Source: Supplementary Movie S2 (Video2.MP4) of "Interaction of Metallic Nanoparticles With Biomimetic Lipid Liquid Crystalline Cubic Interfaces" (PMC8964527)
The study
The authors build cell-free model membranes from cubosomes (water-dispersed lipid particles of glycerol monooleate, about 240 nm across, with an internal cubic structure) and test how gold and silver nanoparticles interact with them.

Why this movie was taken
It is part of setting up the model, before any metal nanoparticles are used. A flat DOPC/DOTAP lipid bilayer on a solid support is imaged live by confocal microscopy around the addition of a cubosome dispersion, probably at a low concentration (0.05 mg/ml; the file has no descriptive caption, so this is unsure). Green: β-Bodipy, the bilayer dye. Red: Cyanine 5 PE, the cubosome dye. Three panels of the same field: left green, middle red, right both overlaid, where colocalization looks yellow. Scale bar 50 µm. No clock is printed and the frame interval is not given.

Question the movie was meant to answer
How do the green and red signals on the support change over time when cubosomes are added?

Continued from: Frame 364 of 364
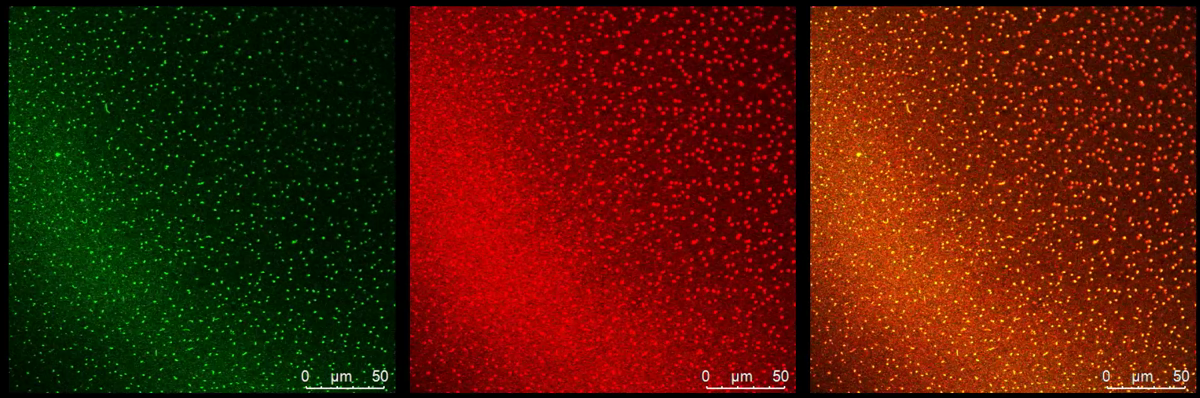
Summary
A flat, cationic DOPC/DOTAP bilayer, normally fluid, meets cubosomes: glycerol monooleate particles that can dock on it, exchange lipid with it or remove lipid from it. No clock is given, so times are frame numbers, and these are uneven: each recorded picture is held for about four frames until frame 267 and for little more than one after 281. From frame 1 to about 171, the β-Bodipy sheet stays continuous but dims by about a quarter, while Cyanine 5 stays near background; a brief jolt at frames 29–32 may be the addition. A faint Cyanine 5 haze is suspected by 217, probable by 263 and unmistakable by 292. It then climbs through 323 while β-Bodipy falls only about 6%, with few lasting new particles, as expected if cubosome lipid spreads into the sheet, though a crowded adsorbed layer is possible. From about 323 to 335, the sheet on one side of an oblique step breaks up into many spots carrying both dyes. The other side follows between about 340 and 352, and diffuse β-Bodipy between the spots weakens. Either mixed lipid condenses in a loaded sheet, or docked cubosomes persist and draw in bilayer lipid.

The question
The movie answers how the signals change clearly, but why they change only partly. Cyanine 5 is nearly absent in frames 1–171, emerges at 217–263, and rises strongly as a mostly smooth haze at 292–323. Most β-Bodipy loss comes before Cyanine 5 appears, so it is largely bleaching or focus drift; during the rise β-Bodipy is nearly level, and exchange is not demonstrated. At 335–364, both dyes gather in scattered, stationary spots, about 90% of β-Bodipy spots having a Cyanine 5 partner by the end, while Cyanine 5 haze persists between them. The paper's other movie repeats the sequence of continuous sheet, smooth Cyanine 5 haze and two-dye spots; there β-Bodipy is almost flat beforehand, falls by about a quarter as the haze rises, and is later depleted much more strongly between the spots. Elsewhere, monoolein cubosomes fuse with DOPC supported bilayers and, after saturation, exchange dyes with them while attached (PMC6776645). This movie cannot separate lipid mixing from crowded adsorption and does not show whether bare support is exposed. The addition itself, the frame interval and a cubosome-free control are missing, so uptake rates and a true lag cannot be given; because of the held pictures, the apparent lag is lengthened and the later rise looks steeper than it was recorded.

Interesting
1. After smooth loading, spots appear within a few frames of each other in any one area, about 5 µm apart, and reach nearly the same density on both sides of the step. This could mean a composition at which the sheet buds or condenses, or docked cubosomes becoming stable once the sheet is saturated. Moderately confident in the pattern, unsure of the cause. Test: vary the cubosome dose and see whether spots begin at a fixed Cyanine 5/β-Bodipy ratio; use FRAP to ask whether spots remain connected to the sheet, and AFM or z-stacks for their shape.

2. The oblique step separates regions that convert at different times although their display dye ratios were alike when the first converted, so loading alone may not set the moment. On the late side, onset sweeps from near the step and the β-Bodipy-rich band to the far dim corner. The step may be a lipid edge or a support defect that alters adhesion or lipid mobility. Confident in the timing, unsure of the cause. Test: FRAP across the step before addition, and AFM of the support; repeat with deliberately scratched supports.

3. The brightest anchored punctum looks β-Bodipy-rich while the sheet shifts toward Cyanine 5. It may be a multilayered body whose inner lipid exchanges slowly, but its Cyanine 5 approaches the display ceiling, which could create the same look. Low confidence, from one object. Test: repeat without saturation, and add known multilamellar and unilamellar vesicles to compare their dye ratios over time.

